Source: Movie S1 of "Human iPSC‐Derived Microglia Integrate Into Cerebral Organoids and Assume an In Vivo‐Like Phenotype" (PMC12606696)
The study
The authors make microglia from human induced pluripotent stem cells (iPSCs) and place them in slices of human cerebral organoids from the same donor line, kept on porous inserts with medium below and air above. They examine the cells' shape, behaviour and gene expression in this setting.

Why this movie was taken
It is part of the basic description of the microglia in living tissue. Myeloid precursor cells carrying EGFP were dropped onto the slice; this is the 10-day condition, with no treatment mentioned. It is a single greyscale panel of low-magnification live imaging at 37 °C; the bright signal is presumably EGFP in the microglia, with the organoid's own cells unlabelled. The stated frame interval is 37 s, so 30 frames cover about 18 min. The printed clock (0 to 3.625 sec) does not fit this and appears to be playback time. The caption gives a 100 µm scale bar, but none is visible in the first and last frames.

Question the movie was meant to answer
How do the cell bodies and the processes of these microglia behave over time in the slice?

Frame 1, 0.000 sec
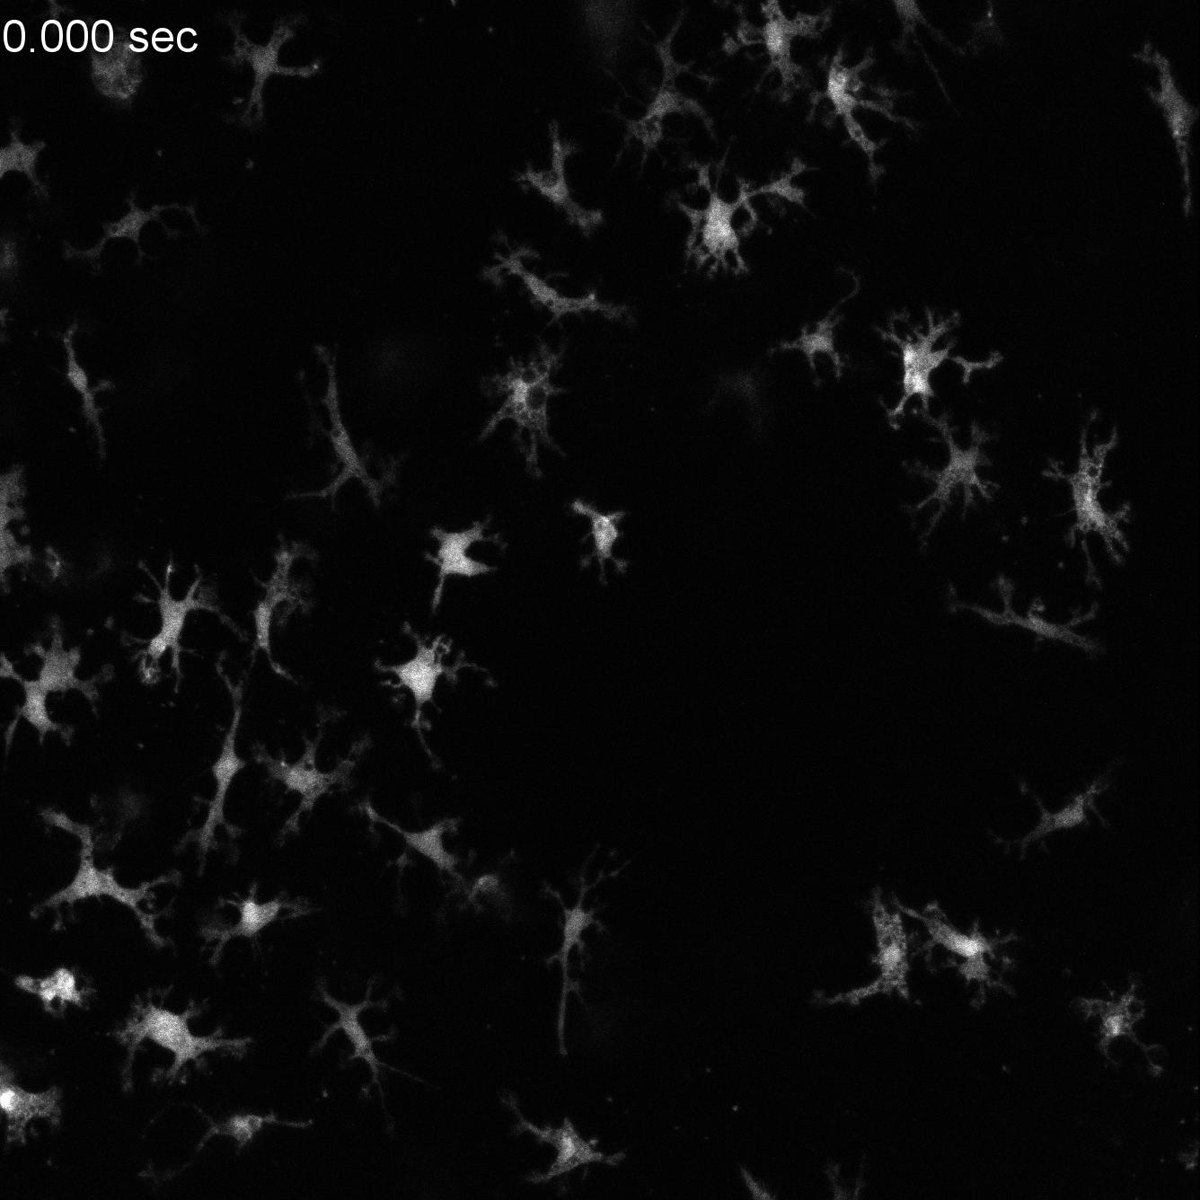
Ten days after being dropped onto the organoid slice, the EGFP-carrying myeloid precursors have settled as separate, branched cells, which suggests that the neural tissue has supported their maturation toward microglia. Their neighbours, presumably neurons, neural progenitors and astroglia, are unlabelled, so the dark spaces are probably tissue rather than void, although the large cell-poor area in the middle could be dense tissue, a cavity or simply an unpopulated region.

In the brain, surveying microglia keep their somata nearly still while actin-driven processes extend and retract over minutes, sampling neighbours and clearing debris; P2Y12 sensing of ATP and ADP steers processes toward injury, and THIK-1 potassium channels help maintain branching. The 18 minutes filmed here test whether these human cells divide the work the same way, with stable bodies and restless arms, or whether they crawl.

The population is mixed at the start. Many cells send several short, thick, branching processes with frilled or knobbed tips from a bright soma, others are stretched between two poles, and one near the lower left is compact with stubby protrusions. The broad arms suggest intermediate maturity or motility. Small dark rounds within some cells may be vacuoles or phagosomes. One frame cannot show which processes are growing.

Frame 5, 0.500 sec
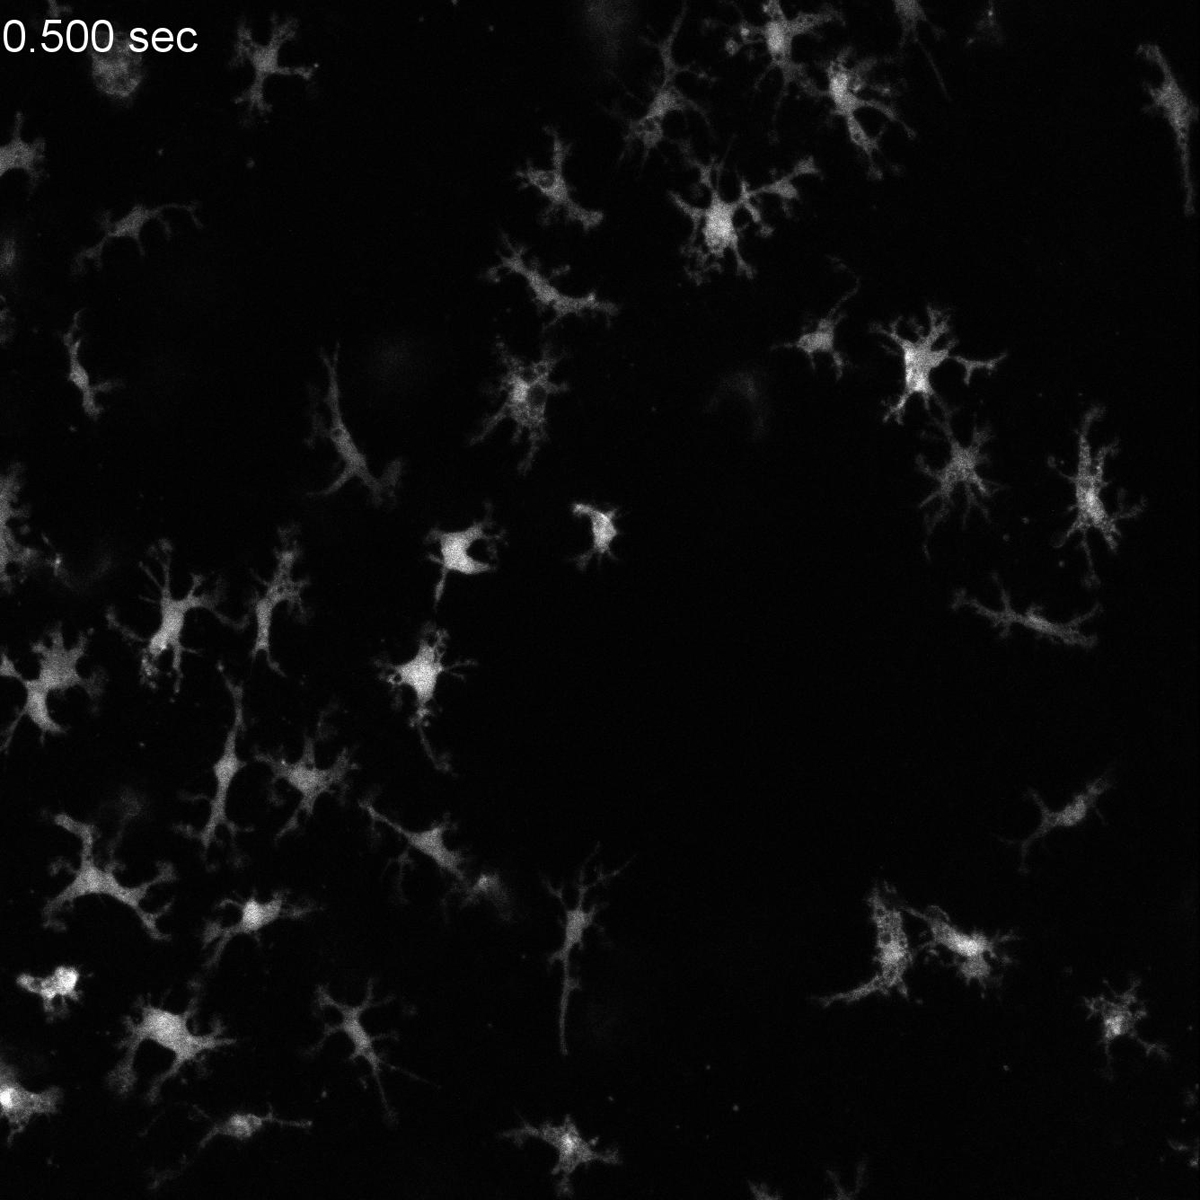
Over about two and a half minutes the microglia remodel their arms while their somata stay almost in place, the division of labour expected of surveillance. The large cell near the lower left shows it best: it swells the end of an arm it already had into a broad bulb, raises another on the opposite flank, and shortens the arm facing the other way. The cell above it sends out a side arm ending in a bulb, while the slender cell at the left edge withdraws much of its lower process, mostly within the first 75 seconds, and the small cell bordering the cell-poor area pulls in its lower branches. In the left-hand group, one cell draws back a side arm that pointed at its neighbour, then sends it out again almost to touching, so the same route can be sampled twice.

Growth and withdrawal within a single cell suggest local control, probably branched-actin assembly at advancing tips and actin disassembly with myosin contraction at retreating ones. The arms share no common heading, which argues against a strong ATP-like injury signal across the field. The compact cell changes its outline but grows no long arms.

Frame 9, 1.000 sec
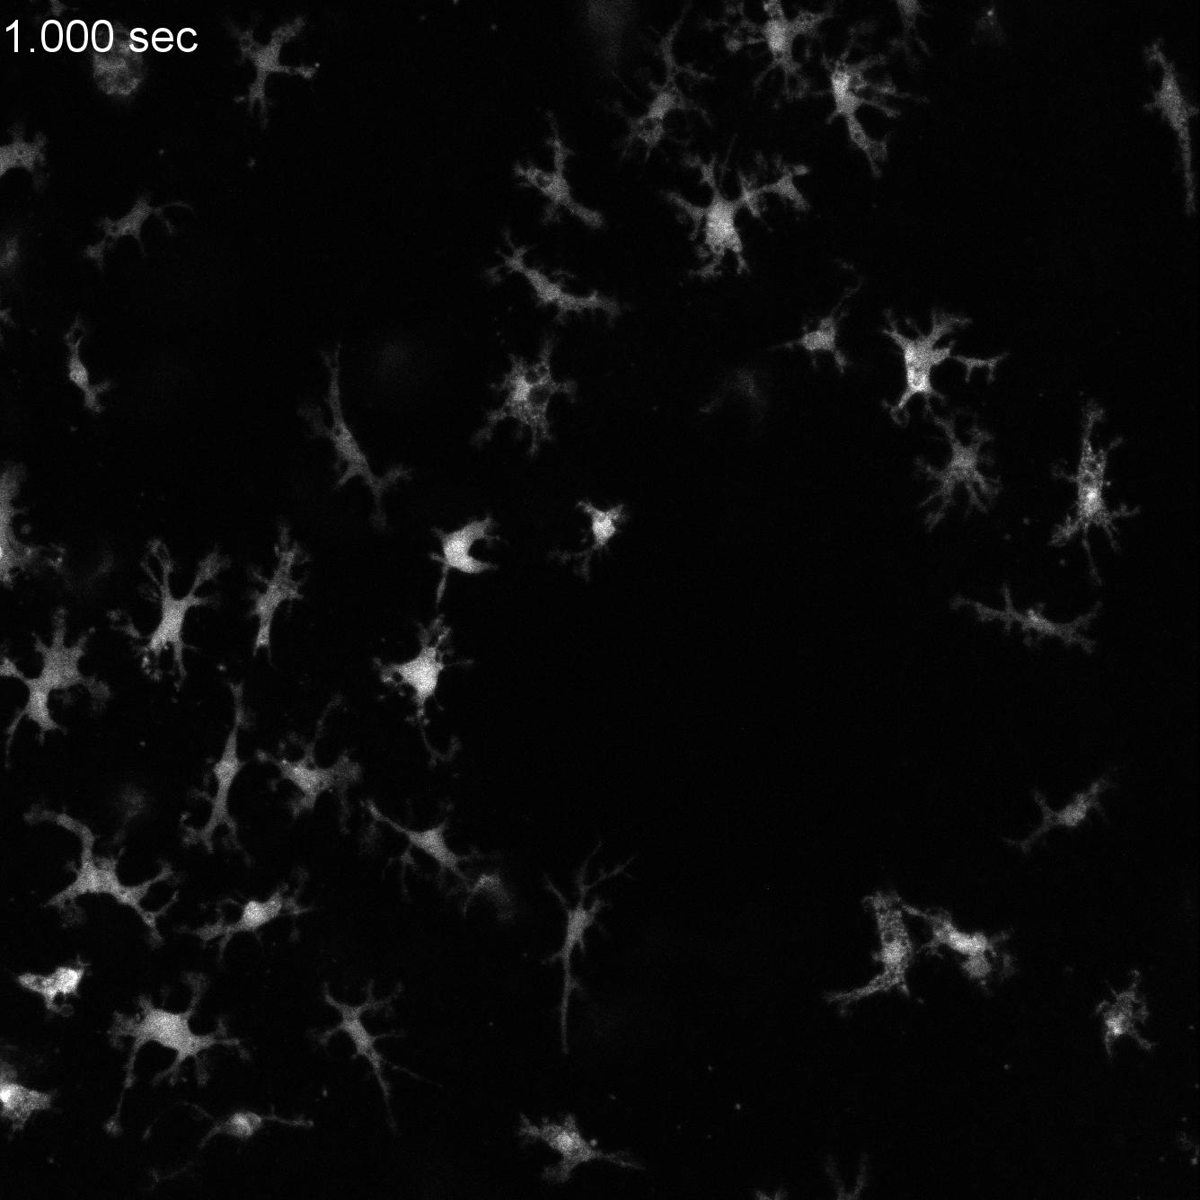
Arms are being replaced rather than simply added, so over these two and a half minutes most microglia redirect their search while their somata hold position. In the left-hand group, one cell gives up the side arm that nearly reached its neighbour, then carries a broad, frilled-tip arm in a different direction. That neighbour also shortens its lower process, so the near-contact is lost from both sides. In the neonatal mouse retina, modelling points to direct cell-cell contact as the main source of even microglial spacing [PMC8608893]; this withdrawal would fit such repulsion, but a few events cannot show it. The slender cell just below pulls back one prong of its upper fork, and a bright speck stays where the tip had been, perhaps membrane left behind or debris it had touched.

The large lower-left cell draws its thick arm into a longer, slender one ending in a bulb and raises another on the opposite side. The small cell bordering the cell-poor area, which had pulled in its lower branches, now sends out a new one, so retraction is reversible. Broad tips on thinning shafts suggest branched actin probing at the front, with microtubules probably supporting the shaft. The compact cell still grows no long arms.

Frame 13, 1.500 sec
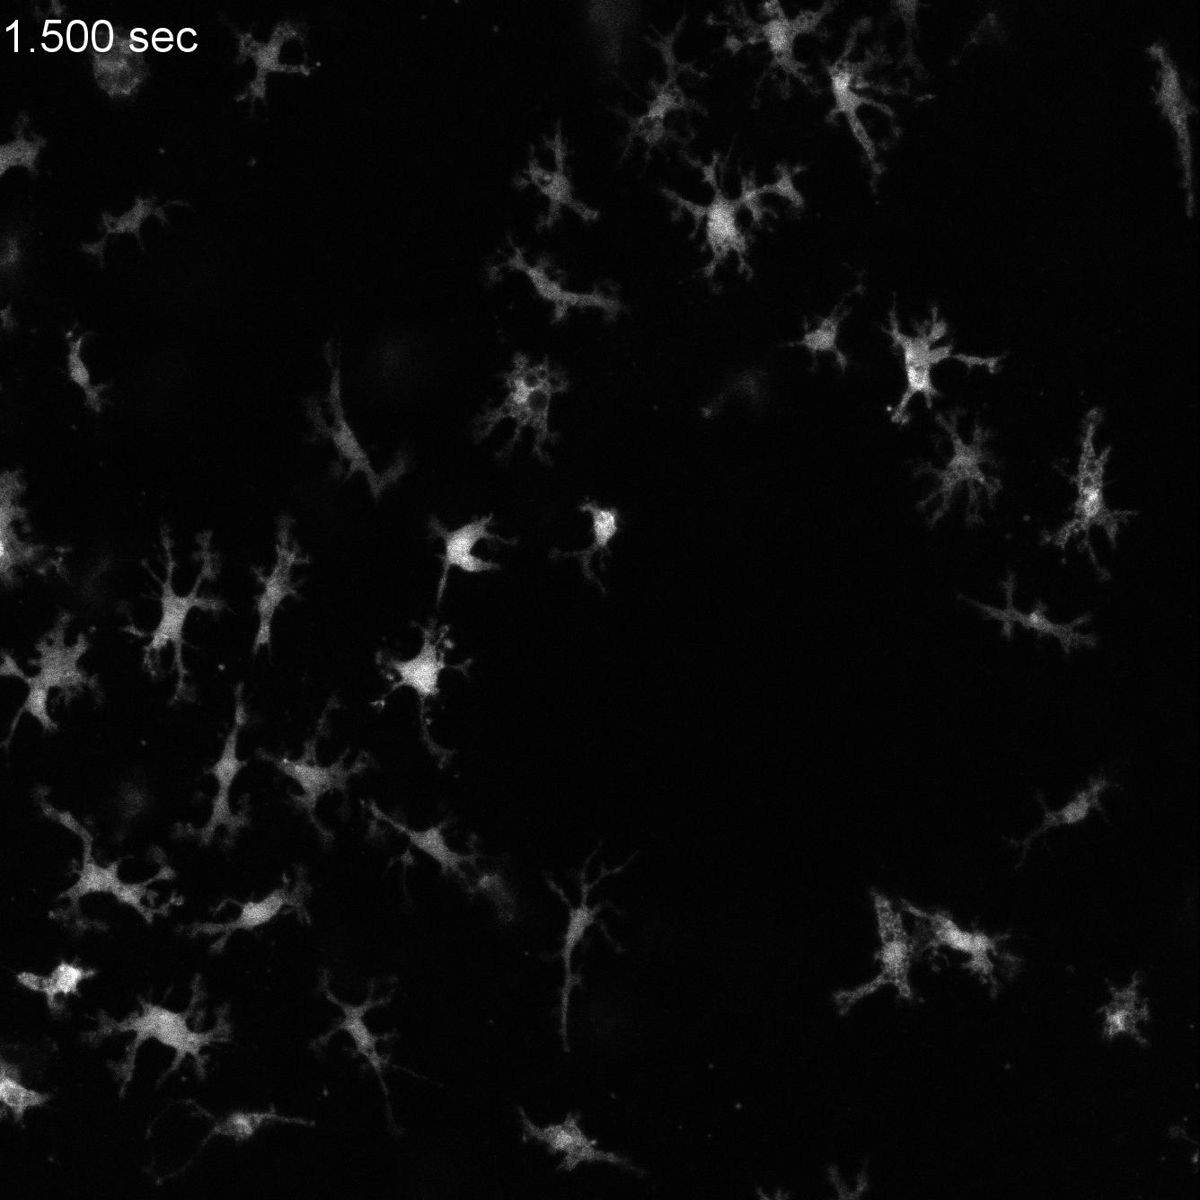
The microglia keep sampling on a timescale of minutes, and even a long arm is not a commitment. The large lower-left cell hauls back the slender, bulb-tipped arm it had drawn out, most of the loss coming in the last 75 seconds or so, and keeps a shorter, frayed stub and short arms probing from its flanks. That loss weakens my suggestion that microtubules were stabilising this arm; contraction or actin disassembly probably outpaced any support.

The cell above narrows its frilled arm and curls the tip of one prong of an opposite fork into a small loop. This could be a cup around debris or a neighbour's process, but with no labelled cargo it may just be membrane folding. The small cell bordering the cell-poor area lengthens its lower branch and pulls in its upper prongs, whereas the long tail of the slender cell below that area barely changes, suggesting a more stable shaft or anchorage.

Most somata still hold position, with one exception. In the left-hand group, the cell that had been shortening its lower process now shifts its brightest, thickest part along its own axis, away from that process, by more than half a soma width. Cytoplasm, perhaps with the nucleus, is probably flowing forward from a narrowing rear, a step closer to migration than to arm sampling.

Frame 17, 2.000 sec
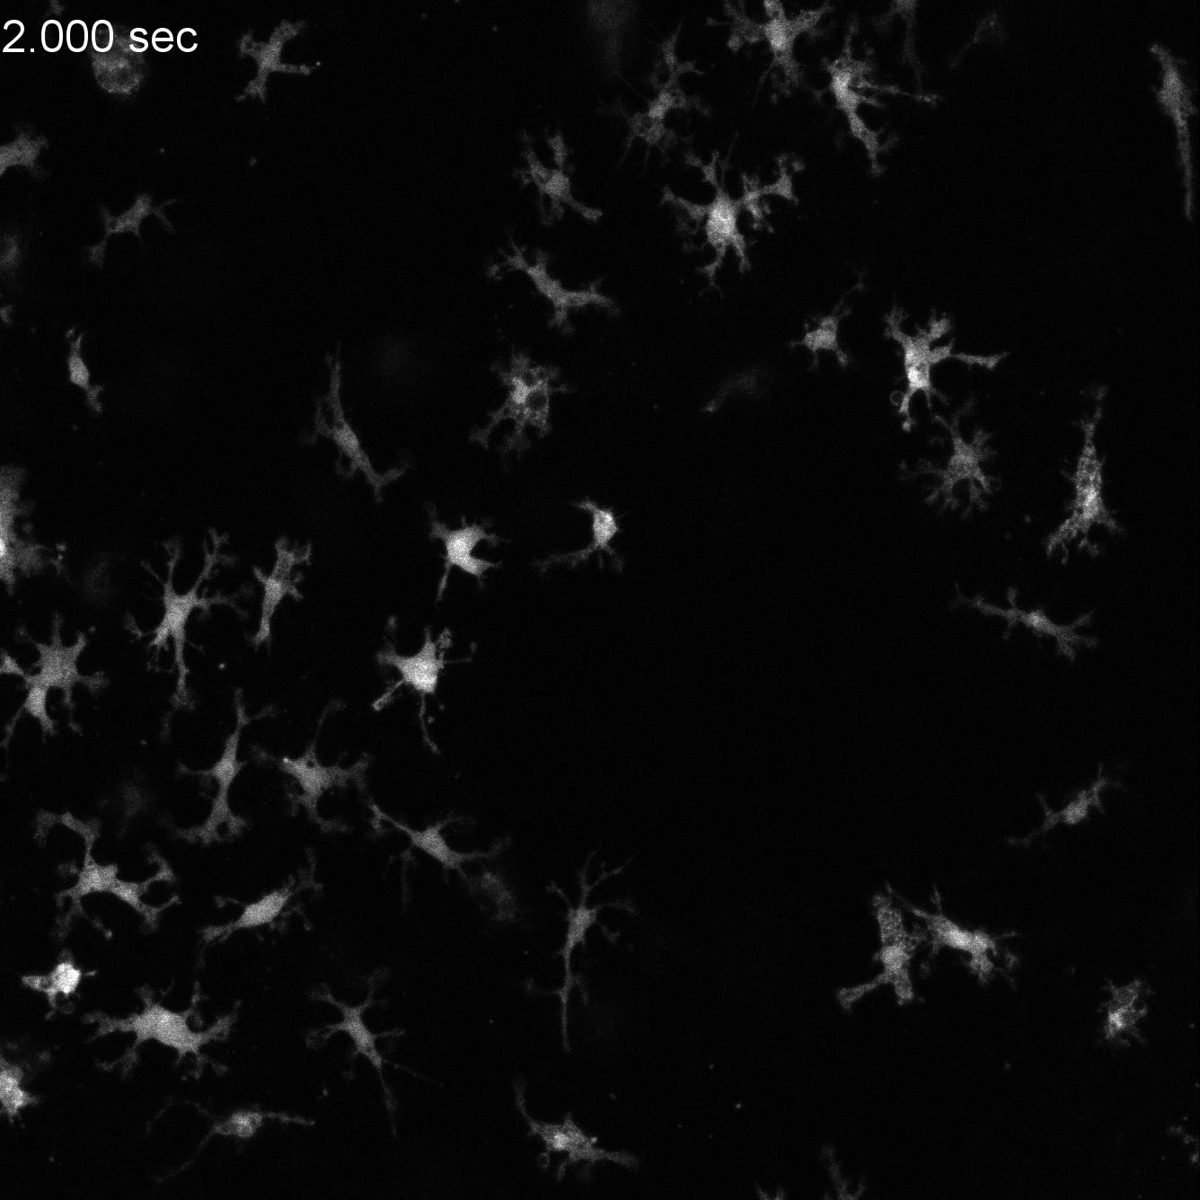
The microglia now change where they branch as well as how far they reach, so most resample new tissue without moving their somata. The slender cell below the cell-poor area sprouts a new twig from its steady tail, opposite one it already had, which suggests that a stable shaft can serve as a base for local actin outgrowth. The small cell bordering that area gives up its downward branch and lengthens the one reaching sideways, and the bright cell below and to its left extends a straight arm toward the left-hand group as its lower process loses its far end.

The small loop in the left-hand group has collapsed to a knob on its fork, while the same cell sends a bulb-tipped branch downward; transient folding or brief probing fits better than completed engulfment. A bright cell at the upper right raises thin rings beside its lower process, in different places within a minute or so, as it had done earlier. Such short-lived rings look like circling ruffles or open macropinocytic cups, though no cargo is visible.

The cell in the left-hand group that was shifting its bright part now gathers it into a compact body with a narrow stalk behind. The compact cell narrows its side lobe yet stays short-armed, so cells still differ in reach.

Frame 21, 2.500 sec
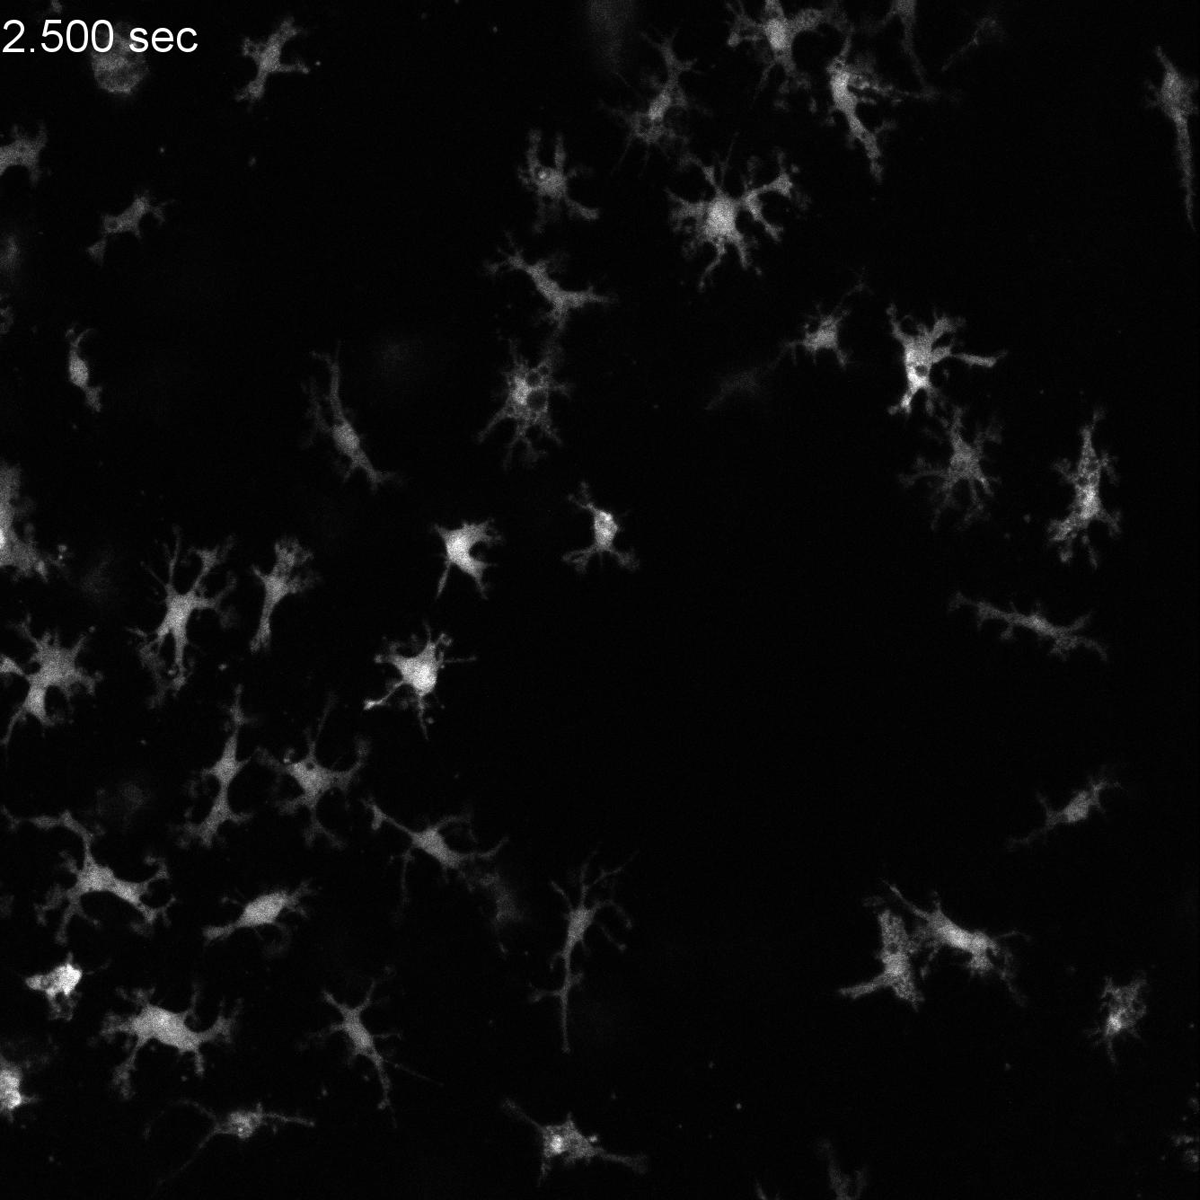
The microglia keep taking back some arms while extending others from bodies that now all hold position. In the left-hand group, a thin twig from one cell bridges to a prong of its neighbour in the first frame of the interval and has let go 37 seconds later, so contact between these cells can be very brief. The cell with the forked branch runs its upper arm out into a long, thin reach toward the left edge. The large cell beneath it pulls in an upper branch and lowers a bulb-tipped arm. The small cell bordering the cell-poor area shortens its sideways branch, splays its lower feet to both sides and splits the tip of its upper prong, so its main axis of search is provisional.

The ring beside the upper-right cell's process is gone almost at once, leaving a thicker, brighter end. In the same cell's soma a dark round compartment, faint at the start, becomes sharp over the next two minutes. It could be a vacuole or macropinosome growing or moving into focus; it was already forming before the ring went, so a link between them is a guess.

The compact cell puts out a looped frill, showing active membrane ruffling despite its short reach. The steady tail below the cell-poor area keeps its length and side twigs, supporting a stable shaft with local outgrowth.

